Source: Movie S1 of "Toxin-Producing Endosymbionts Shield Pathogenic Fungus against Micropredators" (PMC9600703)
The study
The fungus Rhizopus microsporus can carry bacteria (Mycetohabitans rhizoxinica) inside its hyphae, and these make the toxin rhizoxin. The authors ask what the bacteria and toxin do when the fungus meets small soil predators: an amoeba and nematodes.

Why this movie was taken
To look closely at the nematode Aphelenchus avenae, known from earlier work to feed on fungi by means of a stylet, together with the fungus. The fungus here is strain ATCC 62417/S, cured of its bacteria with antibiotics, so it makes no rhizoxin. Hyphae grew into a microchannel slide filled with potato dextrose broth; worms were then added and kept with the fungus for about 24 h (21°C) before filming on a spinning disc microscope. Single greyscale panel; no stain or fluorescent marker is mentioned for this movie. The long thick bodies are worms, the thin threads hyphae. The printed clock (apparently min:s) runs from 42.788 s to 01:35.642, 247 frames, about 0.2 s apart on average. Scale bar 100 µm.

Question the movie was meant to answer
How do the worms behave among hyphae without bacteria, and does anything change in the worms or the hyphae?

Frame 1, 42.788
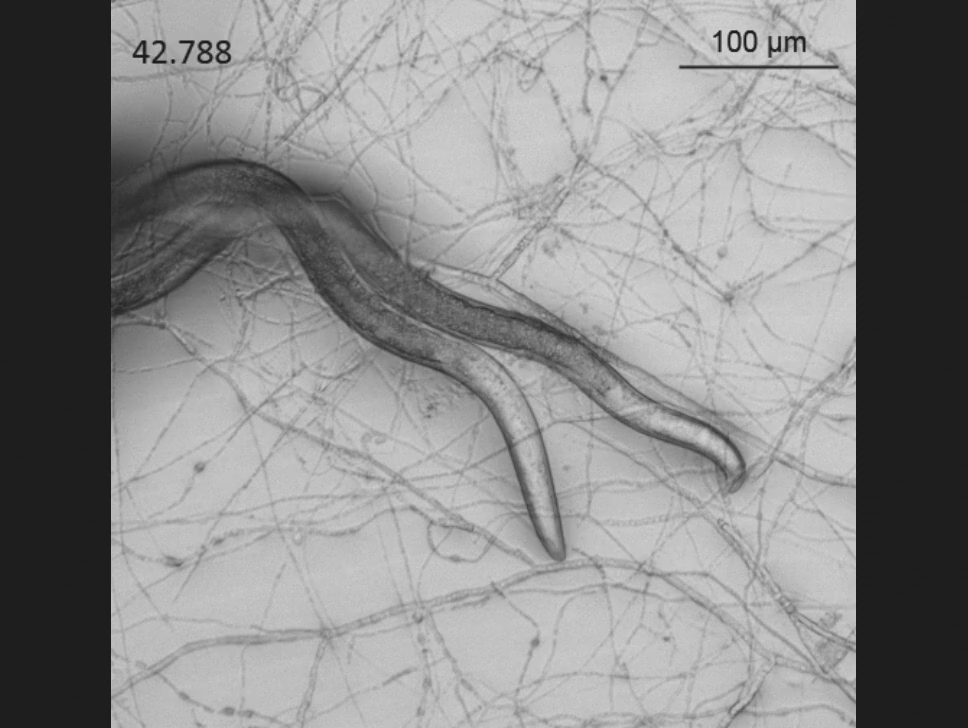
Two fungus-feeding nematodes lie among living hyphae, in contact with possible food, though this frame alone cannot show whether either is feeding. In *Aphelenchus avenae*, earlier work describes a hollow stylet that pierces the hyphal wall, after which a muscular median bulb in the pharynx pumps out the cytoplasm. *Rhizopus* should be vulnerable to this because its hyphae have few septa, so turgid, streaming cytoplasm is continuous over long distances and one puncture could drain a long stretch.

Each worm's dark, granular trunk is probably intestine loaded with storage lipid, which suggests well-fed animals. The clear stretch at each visible end, roughly 100 µm long, fits a pharyngeal region better than this species' short tail, so these are probably heads, although no stylet is resolved. One tip rests beside a thick hypha, while the other bends sharply down onto the network. The smooth body curves fit muscle-driven bending, but movement cannot be judged yet.

After about 24 h together, the hyphal mesh is still extensive. Some threads have uneven or segmented contents, which could reflect vacuolation, age or earlier feeding. Without bacteria or rhizoxin, the test is whether the worms stay active and probe, and whether hyphae lose their contents.

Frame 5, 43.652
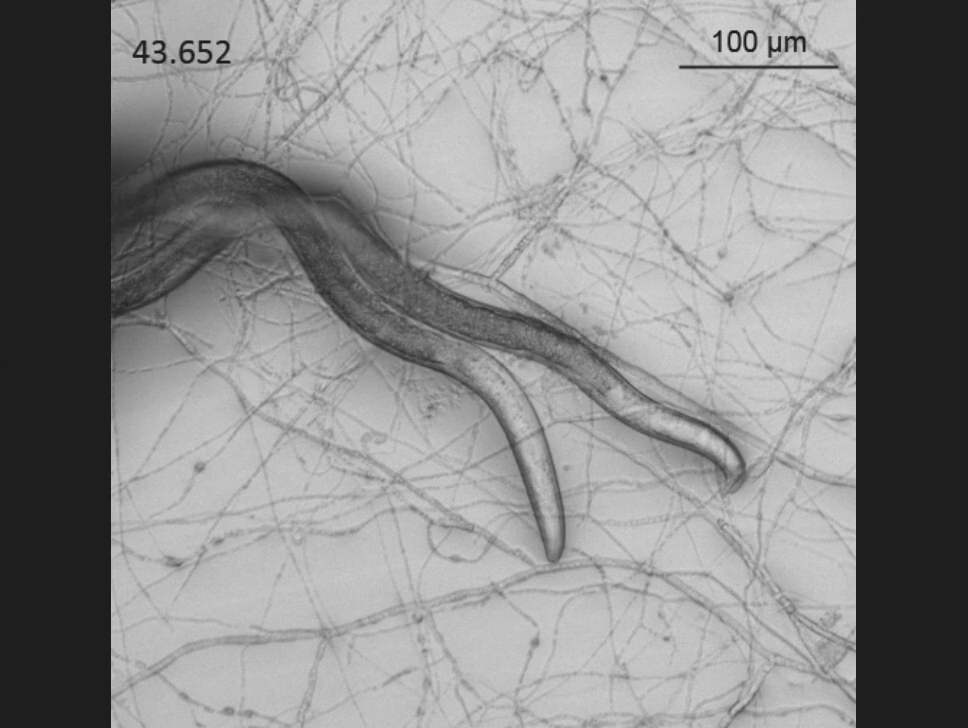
The worm beside the thick hypha is swinging only its front end, probably to search the hyphal surface. Its tip sweeps several micrometres to one side within about 0.2 s, stays there briefly, swings back and then starts another sweep, while the granular trunk behind it holds still. This answers the earlier doubt about movement for this worm and supports reading the clear end as a head, because a tail would more often be carried along by a body wave.

Such local bending probably comes from alternating contraction of opposing muscle bands in the head and neck, pulling against the pressurised body cavity. In *C. elegans*, head muscles are controlled separately enough to allow foraging swings without crawling. In fungus feeders, lip sensilla sample surfaces before the stylet is thrust, but no thrust or pharyngeal pumping is resolved here.

The second worm keeps its hooked tip almost still, which could mean rest or sustained contact. Nearby hyphae show no visible collapse or emptying.

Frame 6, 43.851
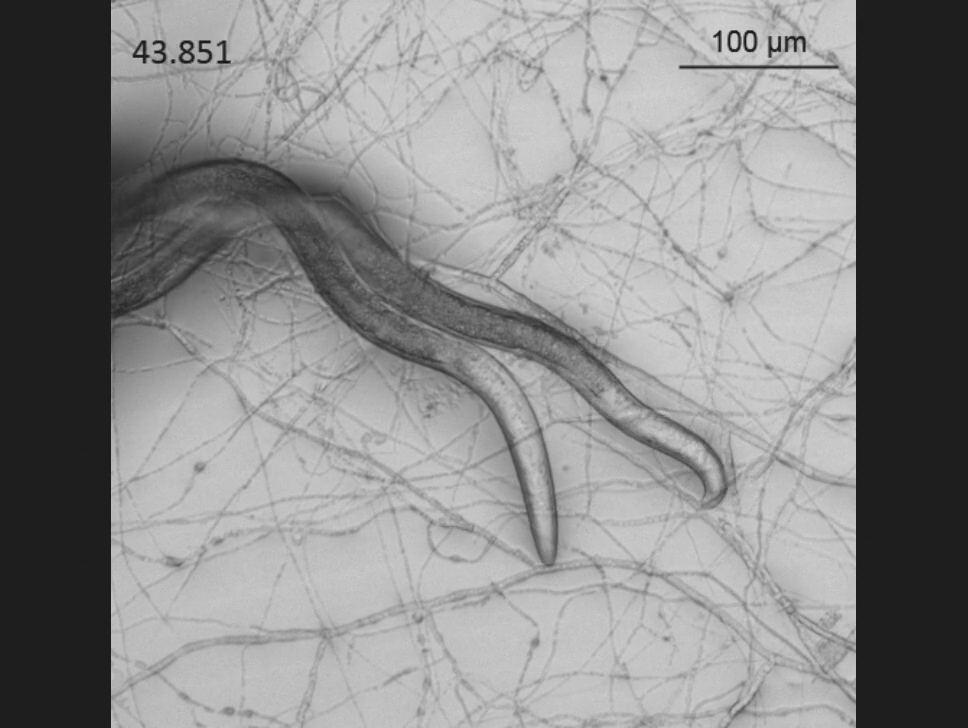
The second worm has now begun to swing its front end too, so its stillness was a pause rather than lasting rest. In about 0.2 s its hooked tip sweeps roughly 20 µm toward the other worm, away from the long hypha beside its neck, while most of its granular trunk stays in place. The bend tightens along the clear region, probably because body-wall muscle shortens on the inner side of the curve while the opposite side relaxes. Such local, fast bending supports this end being a head, as with its neighbour, and looks more like searching than crawling.

A shift this large also argues against a stylet being fixed in one hypha across the interval, although brief probing between frames would be missed. The first worm continues its smaller sweep, moving its tip about 5 µm along the thick hypha. That hypha keeps its width and contents, so neither head's contact has visibly drained a hypha.

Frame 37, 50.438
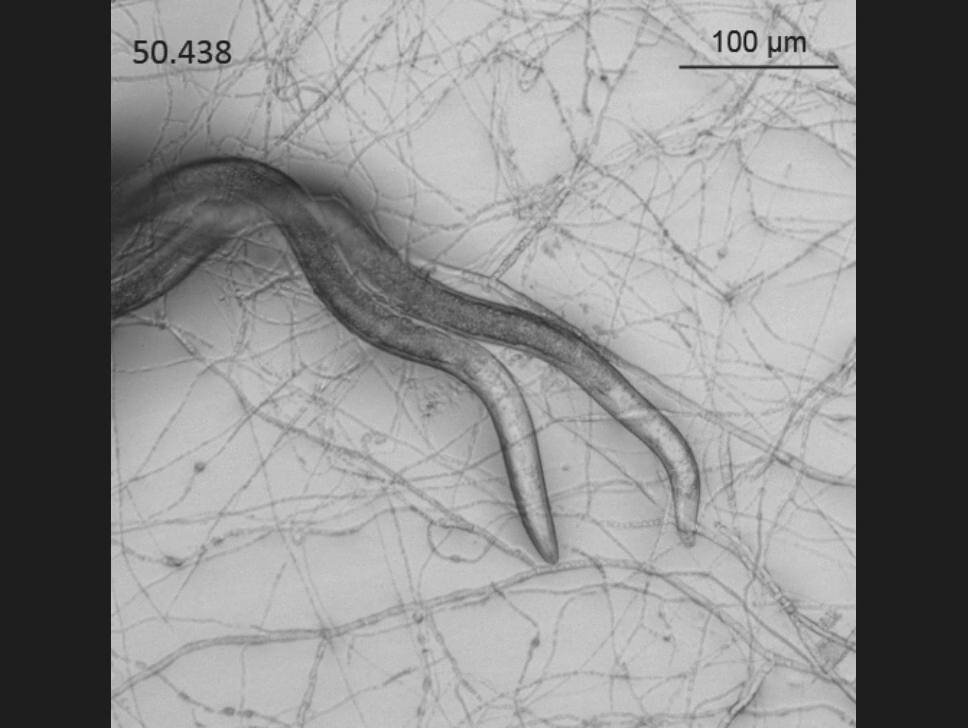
The second worm keeps searching with its head through several bends, while its neighbour settles. Its hooked tip opens, swings toward the neighbour, straightens back along the long hypha, curls tightly again, then uncurls to reach almost 30 µm from where it began. The larger changes of posture take about a second, and most of the granular trunk stays put, so this is still foraging rather than crawling. By the end the bend involves more of the neck, probably because muscle farther back joins in and lets the head reach new hyphae. The tip's loss of sharpness suggests that it also moves out of the focal plane, so it may be probing in depth.

The first worm makes a slight early adjustment, then holds its lips beside the thick hypha for about 5 s, probably sampling it before any attempt to feed. The region of its neck where the median bulb should lie shows no pulsation. Inside the hypha, small vacuoles drift past the lips at about 1 µm/s in one direction, which is probably the fungus's own cytoplasmic streaming, undisturbed by suction.

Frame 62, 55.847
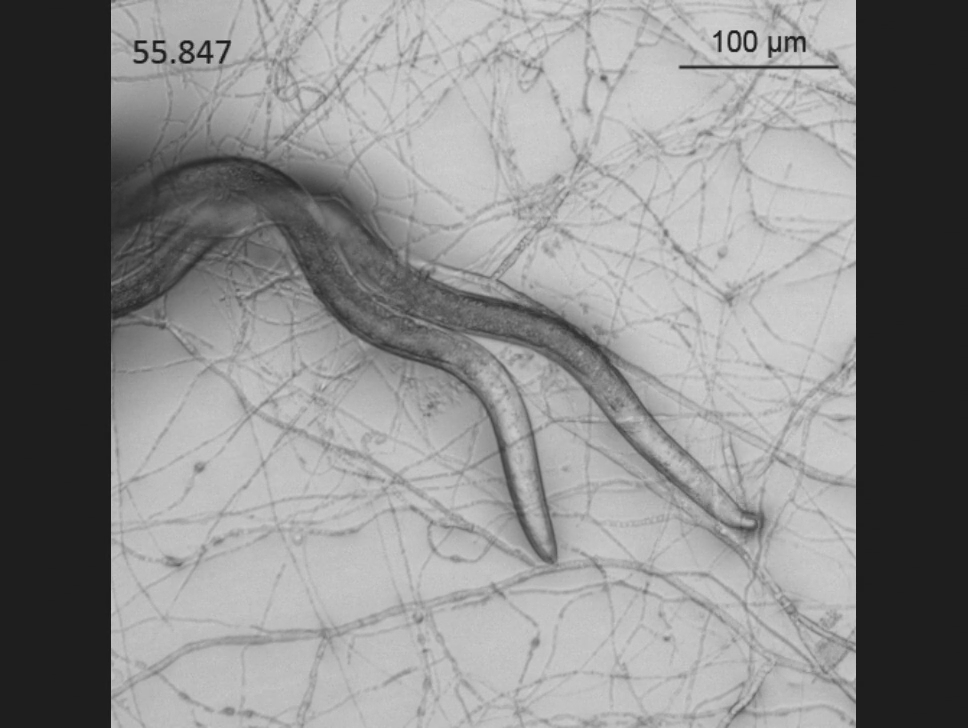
The first worm has probably just pierced its thick hypha and begun to feed. After about 10 s of quiet contact its tip twitches, and at about 55.4 s the lips darken as they press down. In the same moment the hypha's contents jump from a drift of about 1 µm/s to nearly 20 µm/s toward the lips along its main stretch, which passes beneath the second worm's search area. On the other side of the lips, material that had been drifting away turns back toward them. Flow converging from both sides marks a sink at the lips, which streaming alone would not produce; the hypha's turgor, suction or both could drive it. The wall keeps its width as its contents move.

The second worm has turned from broad searching to one small cluster of hyphae. Its neck first uncurls and carries the tip almost 40 µm outward; the lip end then stays near these threads, curling to one side, the other, then back, probably letting lip sensilla sample several surfaces. A short hypha beside the head tilts as it presses past, flexible but unbroken. The tip ends dark and blunt, probably tilted out of focus.

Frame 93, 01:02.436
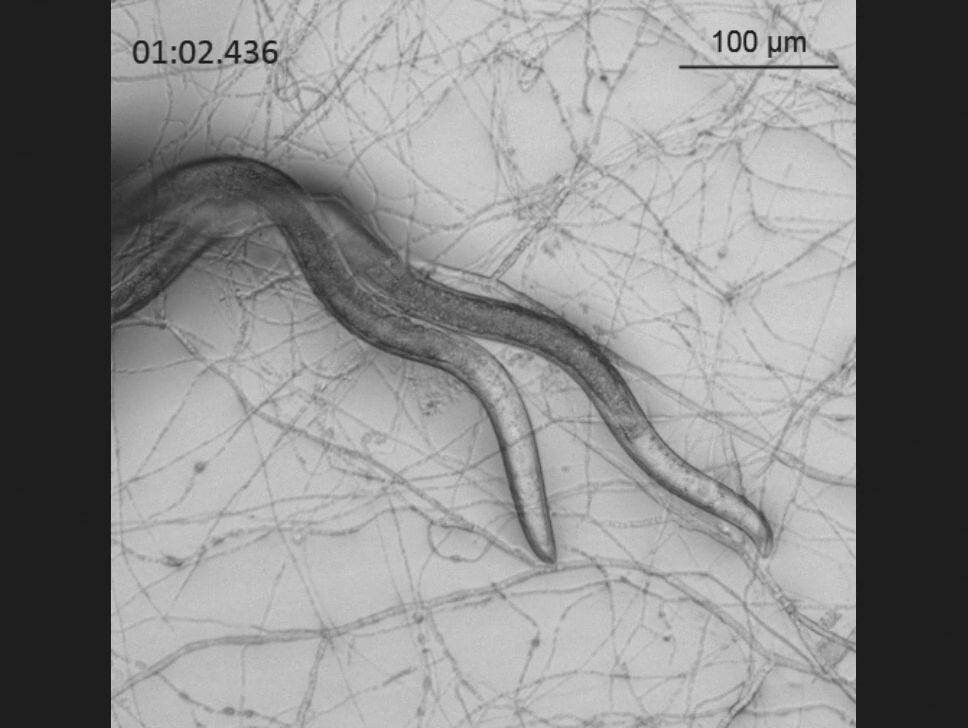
The first worm is feeding: its median bulb pumps while cytoplasm streams through the punctured hypha to its lips. About 70 µm behind the lips an oval in the clear neck flickers dark at its centre, while the neck around it stays still. This matches the median bulb and its valve, whose base lies 69–77 µm from the front end in one measured population of this species (PMC11206008), so this clear end is certainly the head. Radial muscle in the bulb probably opens the lumen to draw fluid through the stylet, although frames 0.2 s apart cannot give a true pumping rate. Vacuoles in the hypha run toward the lips at 15–20 µm/s, while contents on the other side creep back at about 1 µm/s. The thick hypha keeps its outline, because fresh cytoplasm replaces what leaves.

The second worm, still searching, widens its sweep. Its lip end stays near the same cluster for about two seconds, then the neck bows and the head swings away from its neighbour past the short hypha before hooking the other way. The front of its intestine ends about 10 µm farther forward, so the trunk assists the reach. Such free sweeping makes sustained feeding by this worm unlikely here.

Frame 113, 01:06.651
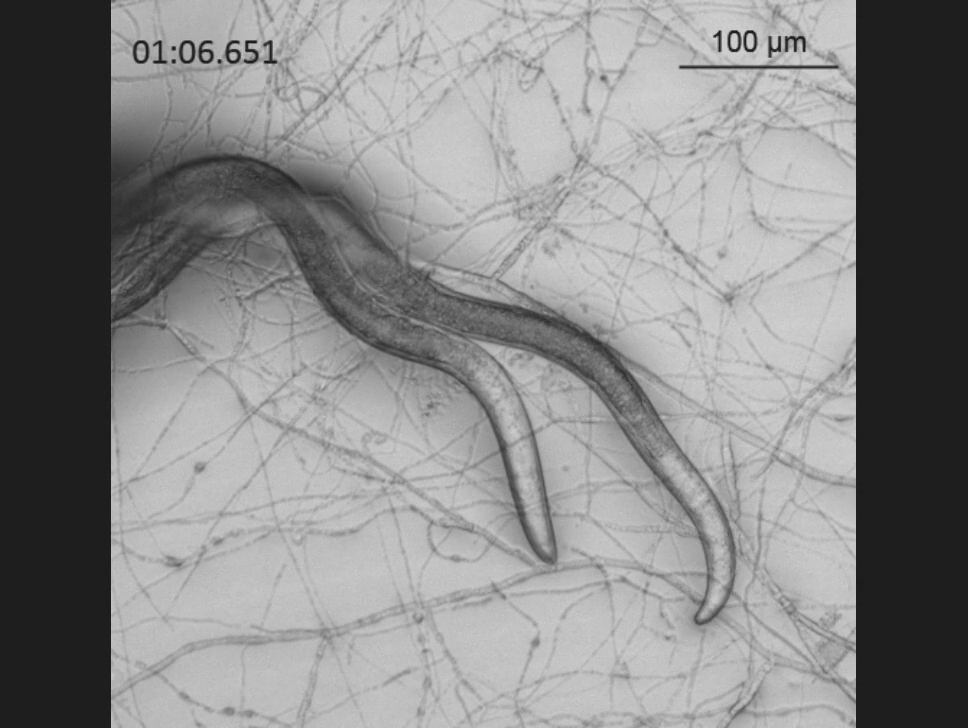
The second worm has turned its local search into a forward crawl, leaving the hyphal cluster for new threads. Its head first curls tightly toward its neighbour, with the tip out of focus; then its neck uncurls and straightens within about 1.3 s before bowing toward the neighbour again. The tip ends about 60 µm from its start, across the long hypha on which the first worm is feeding. The front of the intestine advances about 20 µm, mostly in the last two seconds, and the trunk behind shifts slightly along its existing curve. Body-wall muscle probably pushes the body along while head muscle keeps steering, and nearby hyphae may supply grip. The short hypha it had pressed against now stands clear, displaced but apparently intact.

The first worm keeps pumping with its head still. The valve of its median bulb darkens in brief pulses, about one each second as caught by this frame rate, and vacuoles continue to pass from beneath the second worm's head to the first worm's lips. Their speed falls from about 15 to 9 µm/s, probably because pressure in the drained stretch is dropping or flow through the hypha or stylet meets more resistance.

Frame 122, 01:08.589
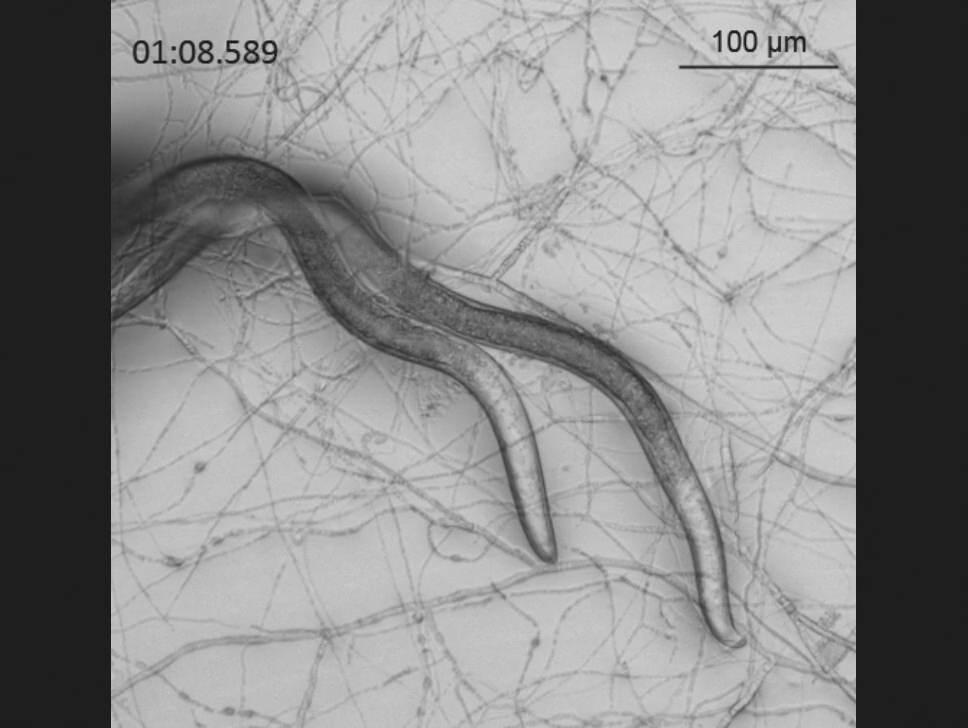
The second worm keeps crawling forward while its head changes from curling toward its neighbour to probing the other way. The inward hook at its tip opens within about 0.9 s as the neck straightens, then the last part of the head curls slowly outward, ending nearly 30 µm from its start. The tight bend at the very end, on an almost straight neck, supports separate control of head muscle and probably turns the lips toward new hyphae.

The front of the intestine advances roughly 15–20 µm, and the granular trunk just behind it bows outward as the neck flattens. Contraction is therefore now stronger farther back, perhaps because a bend is passing rearward in a crawling wave, although this short interval cannot establish a full wave. The tip briefly looks dark and blunt, probably tilted out of focus, and no stylet thrust is resolved.

The first worm goes on feeding without moving its head: its bulb valve still flickers, and cytoplasm still runs to its lips at roughly 10 µm/s, passing under the second worm's body. That passage does not stop the flow, so the hypha is not pinched shut.

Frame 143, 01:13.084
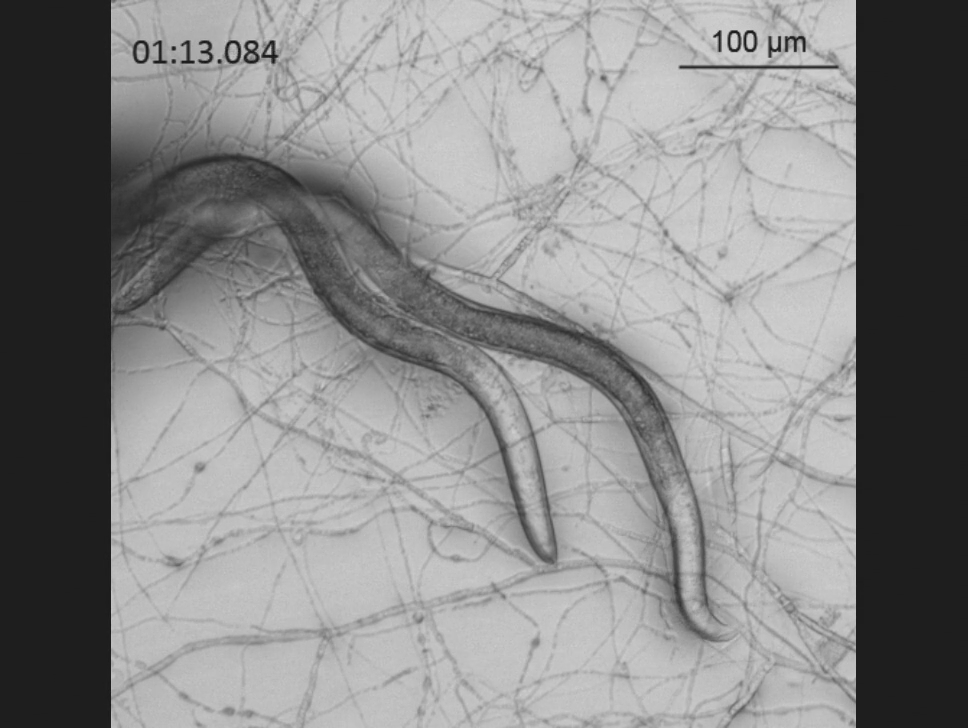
The second worm has stopped advancing and now works at one spot, keeping its lip end within a few micrometres of the same place while its neck swings toward its neighbour. The neck behind the tip shifts roughly 15–20 µm, mostly after the first 1.5 s, deepening the outward hook. The front of the intestine gains little ground. Opposing bends in neck and head tip probably come from muscle contracting on opposite sides at the two levels. Holding the lips steady as the neck moves would suit contact with a hypha, but coordinated bending alone could also explain it, and the blurred tip hides any thrust.

Far behind, a blunt, granular body end slides into view, probably the tail of the crawling worm catching up, though the overlapping bodies make its owner uncertain.

The first worm continues its meal more slowly. Its bulb still flickers, now with fewer strong pulses, and the flow to its lips falls from about 10 to roughly 4 µm/s, while contents on the far side of its lips have almost stopped moving. Weaker pumping and falling pressure in the drained hypha could each cause this.

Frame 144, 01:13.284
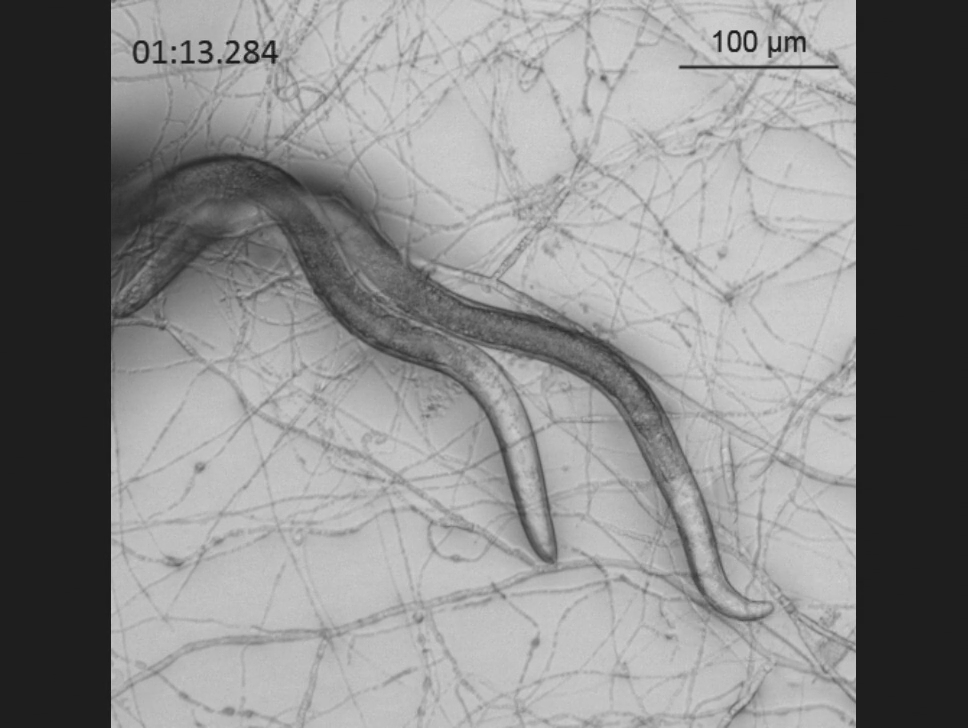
The second worm abruptly ends its hold on one spot, flinging its head away from its neighbour in a single 0.2 s step. The lip end moves nearly 30 µm, while the neck swings about 10–20 µm the same way and straightens, and the front of the intestine follows by less than 10 µm. Body-wall muscle on the outward side probably shortened as the inward side relaxed, with the head muscle keeping the tip hooked.

If the stylet was engaged during the earlier hold, it has now been withdrawn. Such a quick release fits a brief probe or simple lip contact better than sustained feeding, though a short stylet thrust in the blurred interval cannot be excluded. The tip has come back into focus, blunt and smooth with no stylet protruding, and now lies close to a thicker hypha with segmented contents, a possible next target.

The threads it left show no visible leak. The first worm's head stays fixed at its feeding site.

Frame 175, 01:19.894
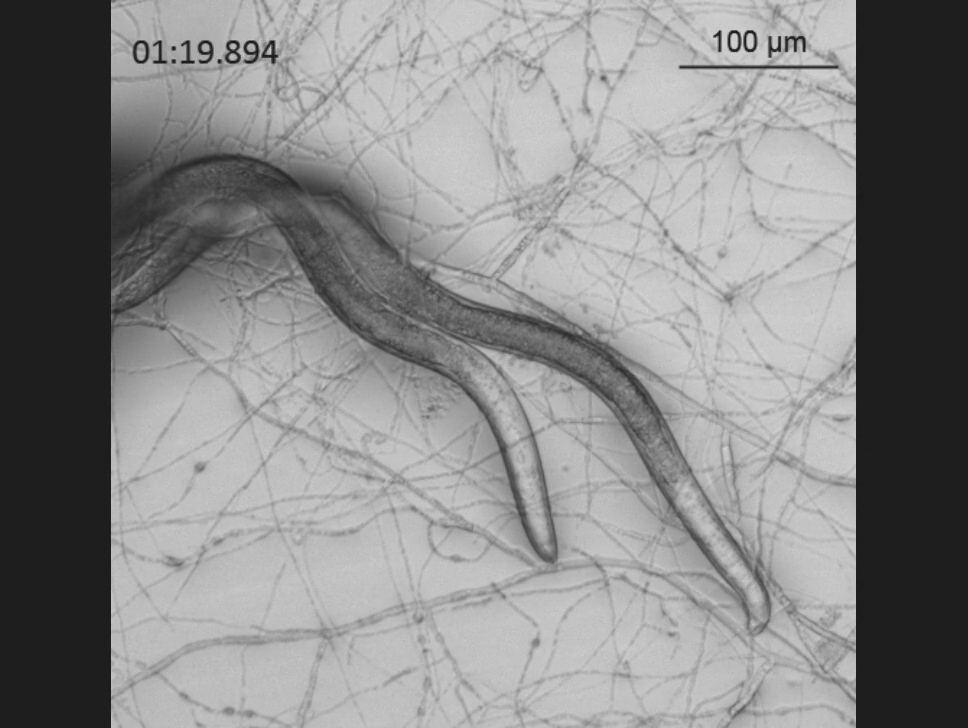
The second worm has gone from searching to holding its lips against one place, but without the signs of feeding that its neighbour shows. Within about 1.1 s its neck straightens and the outward hook reverses, bringing the lips roughly 20 µm to a spot on or beside the long hypha that the first worm is draining, about 140 µm along it. The lips therefore moved away from the segmented hypha. For the next 5.5 s the lip end, neck and front of the intestine barely shift.

Such steadiness suggests that foraging bends are suppressed while muscle tone holds the lips in place. No bulb pulsation is visible in its neck, and hyphal contents pass its lips toward the first worm at about the same speed, 7–9 µm/s, before and beyond them. Little can be leaving the hypha here, so rest or sensory sampling is likelier than a meal.

The first worm keeps feeding motionless, its bulb still flickering less strongly than at the start. The renewed flow, after slowing to about 4 µm/s, suggests that the drained hypha is still refilled from farther along.

